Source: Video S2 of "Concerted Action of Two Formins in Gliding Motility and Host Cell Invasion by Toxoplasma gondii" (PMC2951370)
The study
Formins are proteins that nucleate actin filaments. The authors characterise TgFRM1 and TgFRM2 and test what each does in tachyzoites, using mutated FH2 domains designed to pair with the endogenous formin. Each is fused to a destabilization domain (DD), so the protein accumulates only when the ligand Shld-1 is added.

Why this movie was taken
It is part of live imaging of gliding, which in this parasite can be circular, helical or twirling. The parasites (RH strain) express DD-F1-IR/AA, the TgFRM1 FH2 domain with two mutations impairing actin binding, and were treated with Shld-1. Freshly released parasites are in Ringer medium on poly-L-lysine-coated glass at 37°C. Single bright-field view, 60× objective, no fluorescent marker. Methods: 1.47 frames per second for 1 min 8 s; the caption says 5X speed. The printed clock runs 0 to 13 sec, so it probably shows playback time (about 68 s real time). Scale bar 19.2 pixels, about 5 µm at 0.26 µm/pixel.

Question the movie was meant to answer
How, if at all, does a parasite expressing this mutant domain move on the glass during the recording?

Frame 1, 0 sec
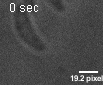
The subject is a Toxoplasma tachyzoite, a crescent-shaped, polarised cell with an apical complex at its front and no cilia or crawling protrusions. From other work, it glides using a motor under its plasma membrane: apically secreted adhesins such as MIC2 grip the substrate, and myosin A, anchored to the inner membrane complex, pulls short actin filaments coupled to those adhesins rearward, driving the cell forward. Its curved, spirally built cortex probably helps to make paths circular or helical.

Most of the parasite's actin is unpolymerised, so filaments must be nucleated on demand, a job formins can do. FH2 domains work as dimers. Shld-1 should stabilise the mutant TgFRM1 domain, which could pair with endogenous TgFRM1 and spoil its nucleation. If gliding needs that activity, the motor should lack track even with myosin and adhesins intact.

At the start, one elongated, gently curved parasite lies along the glass with a smooth, intact outline, and part of a second lies beside it at the field edge. Contrast comes only from refraction, so actin, the mutant protein and the apical end cannot be identified. A single frame cannot separate gliding from rest; displacement along the long axis, or its absence, will be the test.

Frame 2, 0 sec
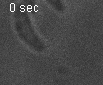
The parasite stays where it was: its visible end and curved flanks keep the same place and shape to within the blur of the image, and the neighbour's tip also holds position. Neither cell makes a measurable advance along its long axis, and I see no rotation or lifting that would suggest helical gliding or twirling.

In other work, tachyzoites glide at roughly 1 to 3 µm per second, so even one camera interval (about 0.7 s) should shift an actively gliding cell by a noticeable fraction of the scale bar. The motor is therefore probably not producing net traction at this moment, as expected if myosin A lacks actin track. But normal parasites also pause between glides, and poly-L-lysine could hold a cell down, so this brief stillness cannot yet be credited to the mutant TgFRM1 domain. The test is whether it persists over the full minute.

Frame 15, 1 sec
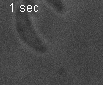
The parasite is not quite at rest: it creeps forward along its long axis, far more slowly than a gliding tachyzoite would travel. If the clock is playback time, this interval is probably 8 to 9 s, enough at the rates seen in other work to cover more than a body length (about 7 µm). Here the visible end and the rest of the visible body advance together by only about 4% of a body length, roughly 0.2 to 0.3 µm. The shift builds up steadily in one direction, while the neighbour's tip moves much less. Neither cell twirls or starts a curved path.

A directed creep of the whole body is more than Brownian rocking, so the motor may already give weak traction. Slow fluid flow past a cell attached along only part of its length could look similar over so short a distance. Either way the parasite is not firmly pinned by poly-L-lysine. Myosin A short of actin track would fit such feeble progress, but so would an ordinary slow start, and this movie contains no untreated parasites for comparison.

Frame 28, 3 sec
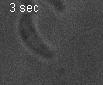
The parasite changes from creeping to gliding. It goes on inching forward for most of the interval. Then, over the last 3 s or so of probable real time, it advances along its long axis at about 0.3 µm per second, if the cell is about 7 µm long. Its visible end gains roughly half a cell width in all, and the curved flanks and internal dark patches shift with it. The neighbour hardly moves, so stage drift is unlikely.

Whole-body displacement that continues the earlier creep and then speeds up suggests the motor engaging, probably with the visible end apical. If so, some myosin A is pulling on actin coupled to adhesins. In other work, loss of FRM1 stops all gliding whereas parasites lacking FRM2 and FRM3 glide normally (PMC6372287), so these filaments probably come from endogenous TgFRM1 that has escaped the mutant domain.

The advance is only about 1 µm, so fluid pushing a loosely attached cell remains possible until the movement is seen to follow the body's curve.

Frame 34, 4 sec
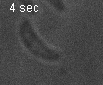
The parasite is now gliding, slowly and along its own curve, in the way expected at the start of a circular glide. Its front moves ahead and swings toward the concave side, while the rear draws up behind along nearly the line the body occupied and pulls clear of its earlier position. The internal dark patches travel forward with the cell, so it is translating rather than stretching, and the neighbour and substrate debris hold still.

This coordinated, frame-by-frame advance makes fluid drift less likely and implies a working motor: myosin A probably still finds enough actin to pull adhesins rearward, and the curved cortex helps set the path. The cell covers roughly 1 µm in about 4 s of probable real time, well below the usual 1 to 3 µm per second. Scarce or short filaments under the mutant TgFRM1 domain could explain that, but so could poor rear detachment from poly-L-lysine. Gliding is therefore not abolished in this cell, although impairment remains plausible.

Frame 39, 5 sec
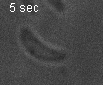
The parasite keeps gliding, and the motion now looks like a sustained circular glide. Front and rear each advance about 1 µm along the body's curve in roughly 3.5 s of probable real time. The long axis turns by 10 to 15 degrees toward the concave side while the neighbour shows no clear displacement. This counterclockwise turn matches the direction reported for circular gliding in other work, if the image is not mirrored, and supports the leading end being apical.

The advance is spread over the whole interval rather than coming in one jerk, so myosin A is probably engaging actin continuously, and drift is now a poor explanation. Speed is only about 0.3 µm per second. The rear moves as far as the front without the cell stretching, which weakens my idea that a stuck rear causes the slowness. Sparse actin track under the mutant TgFRM1 domain fits better, but drag along the whole body on poly-L-lysine remains possible.

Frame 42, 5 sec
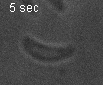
The parasite is speeding up along its circular path. Front and rear each move about 1.4 µm in about 2 s of probable real time, roughly 0.7 µm per second, or more than twice the previous rate. The front moves little at first, then takes two longer steps, while the rear follows more evenly. The long axis turns counterclockwise by about another 20 degrees, a tighter turn for the distance covered than before. The convex flank still slides along almost the same arc and both ends travel equally far, so the cell is not pivoting about a stuck end. Its length is unchanged.

More myosin A is probably now pulling on adhesin-coupled actin, perhaps because new filaments have formed or adhesive contacts have loosened. Either could raise speed, and neither actin nor adhesins are visible. My earlier reading of slowness as sparse actin track looks less secure, since this cell can accelerate, though it remains slower than typical gliding. TgFRM1 that the mutant domain has not inhibited could be supplying the filaments.

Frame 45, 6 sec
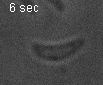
The parasite circles faster still, its motor driving continuous travel along its curved path. Front and rear move about 1.9 and 1.6 µm in about 2 s of probable real time, roughly 0.8 to 0.9 µm per second, and the long axis turns counterclockwise by another 20 degrees. The front takes two long steps and then a shorter one.

The turn per distance gives a path radius of about 4.5 to 5.5 µm, close to the curvature of the body itself. The cell therefore moves roughly along its own arc, so its curved cortex probably guides the circle while myosin A supplies the force.

Speed now approaches the lower end of typical gliding. In this cell, the mutant TgFRM1 domain evidently leaves enough actin for productive traction, perhaps because its expression is low or because enough endogenous TgFRM1 escapes it. The late start may be the clearer defect, though normal parasites also pause.

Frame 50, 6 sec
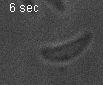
The parasite keeps circling, but its drive has weakened. Front and rear each advance about 1.2 to 1.4 µm in about 3.4 s of probable real time, so average speed falls to roughly 0.4 µm per second, about half the previous rate. The cell takes one clear step, slows to perhaps a quarter of its recent peak without stopping, then steps forward again at the end, with both ends slowing together while the neighbour stays put.

The long axis turns counterclockwise by another 12 to 15 degrees without a clear change in cell length. Turn per distance gives a radius near 5 to 6 µm, a little wider than before. The path therefore changes much less than the speed, which fits a cortex that guides geometry while the motor sets pace, though the two need not be fully independent.

Unsteady traction could come from intermittent actin supply under the mutant TgFRM1 domain, or from uneven adhesin attachment and release on poly-L-lysine; neither is visible. My suggestion that the late start was the clearer defect now looks too narrow, as irregular speed is another candidate, though untreated parasites also vary.

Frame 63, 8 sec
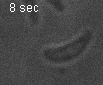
The parasite's glide has stopped. Both ends make one small step of less than 0.5 µm at the very start, turning the long axis counterclockwise by about 4 degrees, then only jitter in place for the rest of about 9 s of probable real time. The cell keeps its length and curve and does not slip back, so its adhesive contacts probably still hold while myosin A delivers no net traction. Exhausted or poorly renewed actin track under the mutant TgFRM1 domain could explain this, but so could adhesins that fail to release, or an ordinary pause.

Meanwhile the end of another cell, probably a third parasite, pushes in from the field edge by roughly 1.3 µm in 3 to 4 s, then halts. The adjacent neighbour stays put, so drift is unlikely. This too could be a short burst of gliding, though tilting of a loosely attached cell is equally possible with so little of it visible. Brief, interrupted movement now seems a better description than simple slowness.

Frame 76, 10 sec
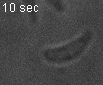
The parasite stays stalled, so its motor gives no net traction for about another 9 s of probable real time. Both ends, the concave flank and the internal dark patches hold position to within the jitter. With the previous interval, the arrest now lasts roughly 17 s, and it is more complete than the opening phase, when the cell was still creeping forward. The cell keeps its curved shape and smooth outline, so visible damage does not explain the stop. The third parasite's tip also makes no further advance, and its small shifts are within the blur.

The glide therefore covered only about one body length and about a quarter of a circle. One guess is that the actin and adhesins engaged at the front were carried to the rear and not replaced quickly, as might happen if the mutant TgFRM1 domain limits nucleation; a calcium-controlled pause in adhesin secretion would look the same. My inference that adhesins still hold the cell was too strong, since poly-L-lysine alone could prevent slipping.

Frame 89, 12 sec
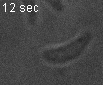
The parasite remains arrested for about another 9 s of probable real time, bringing the stall to roughly 26 s. Front and rear both hold their places relative to the adjacent neighbour; a slight shift of the main cell is shared by that neighbour and so is stage drift. No second glide or twirl begins, so whatever supplied traction earlier has not recovered.

The third parasite is more active but gains nothing. Its tip stays put for most of the interval, then darts out by about 1.2 to 1.3 µm in roughly 1.5 s, stops only briefly and withdraws the whole distance about as fast, ending slightly to one side. Helical and circular gliding go one way, apical end first, so so quick a reversal suggests a loosely attached body tilting or flexing, either passively or by pulling on adhesions that fail to hold. Back-and-forth gliding, called patch or pendulum gliding, has also been reported in tachyzoites (PMC11631758) and cannot be excluded from a tip alone. My earlier idea of a gliding burst at its entry looks weaker.

Failed, reversible movement would suit disturbed actin supply under the mutant TgFRM1 domain, but poor attachment would look the same.

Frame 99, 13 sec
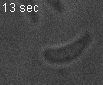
The parasite stays arrested to the end of the recording, bringing the stall to more than 30 s. Its ends and flanks shift only within the jitter and a slight drift shared with the neighbour, and its curvature does not change measurably.

The third parasite's tip draws back by about 0.5 µm, then re-emerges part of the way, swinging across by roughly 0.3 µm to the line it held before its brief outward dart, with its axis tilted. Swinging sideways without net advance fits a loosely held cell pivoting on an attachment out of view, and further weakens my idea that it entered by gliding.

Over about 68 s, then, the main cell crept, made one interrupted circular glide of about a body length and a quarter of a circle, and then stopped. Its motor can work, but not for long. That suits TgFRM1 nucleation being reduced rather than lost, since parasites without FRM1 do not glide at all (PMC6372287). Attributing it to the mutant domain needs many parasites, with and without Shld-1.

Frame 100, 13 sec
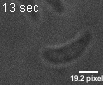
The main parasite makes no new movement as the recording ends: both ends, the concave flank and the broad convex side hold position within the blur, so its motor has not restarted. It shows no added bend, which argues against active flexing. The third parasite's tip is fainter and has not advanced, and the adjacent neighbour stays put.

The printed scale does qualify my earlier speeds. The main cell spans roughly two and a half bars, or about 13 µm if the bar is 5 µm, yet tachyzoites are usually about 7 µm long. My micrometre distances and speeds assume the usual length and would be about twice as large if the bar is right. In the cell's own units, the fastest stretch was a little over a tenth of a body length per second, and the glide as a whole about half that or less. The interrupted movement, turn of about a quarter of a circle and final stall do not depend on that scale. They still suggest gliding that is possible but poorly sustained, with TgFRM1 inhibition a plausible cause that this single movie cannot prove.

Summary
Toxoplasma tachyzoites glide by a cortical motor: from other work, myosin A pulls short actin filaments, coupled to secreted adhesins, rearward, and FRM1 at the apical tip nucleates the filaments needed for gliding (PMC6372287). The main parasite first crept forward, by less than a tenth of a body length, until about clock 3 sec (probably 15 to 17 s real time). It then glided along its own curve, slowly at first, fastest near clock 5 to 6 sec, and faltering after that. From just before clock 7 sec it stayed still to the end, more than 30 s. Both ends advanced together without stretching while its neighbour stayed put, so its motor probably produced real traction.

The cell covered about one body length and its axis turned by about 90 degrees, a quarter circle. A third parasite's tip entered late, darted out once and withdrew, while the adjacent neighbour stayed put. The mutant TgFRM1 domain may have limited actin supply, but neither it nor actin is visible. Residual TgFRM1 is the likeliest source of the filaments used here, because parasites lacking FRM2 and FRM3 glide normally (PMC6372287).

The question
The parasite moves by one brief counterclockwise circular glide between a slow creep and a full stop; I saw no helical gliding or twirling. The frames at clock 0, 3, 6 and 10 sec show the displacement and turn, and 10 against 13 sec shows the stall. For this cell the answer is clear: gliding is possible but poorly sustained. Averaged over the glide, speed was roughly 0.35 to 0.7 µm per second, depending on whether body length or scale bar is trusted. Parasites in the companion recordings look about as long, so the bar, rather than this cell, is probably at fault and the lower value more likely.

An untreated parasite of the DD-F2-R/A line, filmed in the same way, gives a yardstick. It circled about 2.7 times in its recording, averaging roughly 0.12 body lengths per second, against 0.05 during this glide. Its speed also varied several-fold, but it never came to a lasting stop. The main cell's short peak matched that average, so persistence was lost more clearly than top speed. Whether the mutant domain causes this is answered only partly: that control is one cell of another line, and normal parasites also pause.

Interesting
1. Speed rose and fell several-fold while path radius changed only about one and a half to twofold, staying near the body's own curve and tightest as the cell accelerated. The cortex may guide geometry while the motor sets speed, but the two are not shown to be independent. Low to moderate confidence. Test: track many cells, partially inhibit myosin A, and perturb cortical microtubules separately.

2. The motor started and stopped without visible damage, and the cell did not slip back. Actin renewal, calcium-controlled adhesin secretion or failed adhesin release could each gate it. The pattern is clear, its cause a guess. Myosin A knockouts likewise travel only about one body length at about 0.3 µm per second (PMC5242020), so the behaviour marks a weak motor without naming the missing part. Test: image a calcium reporter and an actin chromobody during glides, with graded Shld-1 and traction force microscopy.

3. The third parasite's tip entered ground beside or partly within that vacated by the main cell, then darted out, withdrew completely and swung sideways. Probably it is a loosely held cell pivoting; back-and-forth gliding (PMC11631758), removal of an obstacle or shed adhesin in a trail are other possibilities. Low confidence. Test: use a wider field, stain trails for SAG1 or MIC2, and compare immobilised parasites.

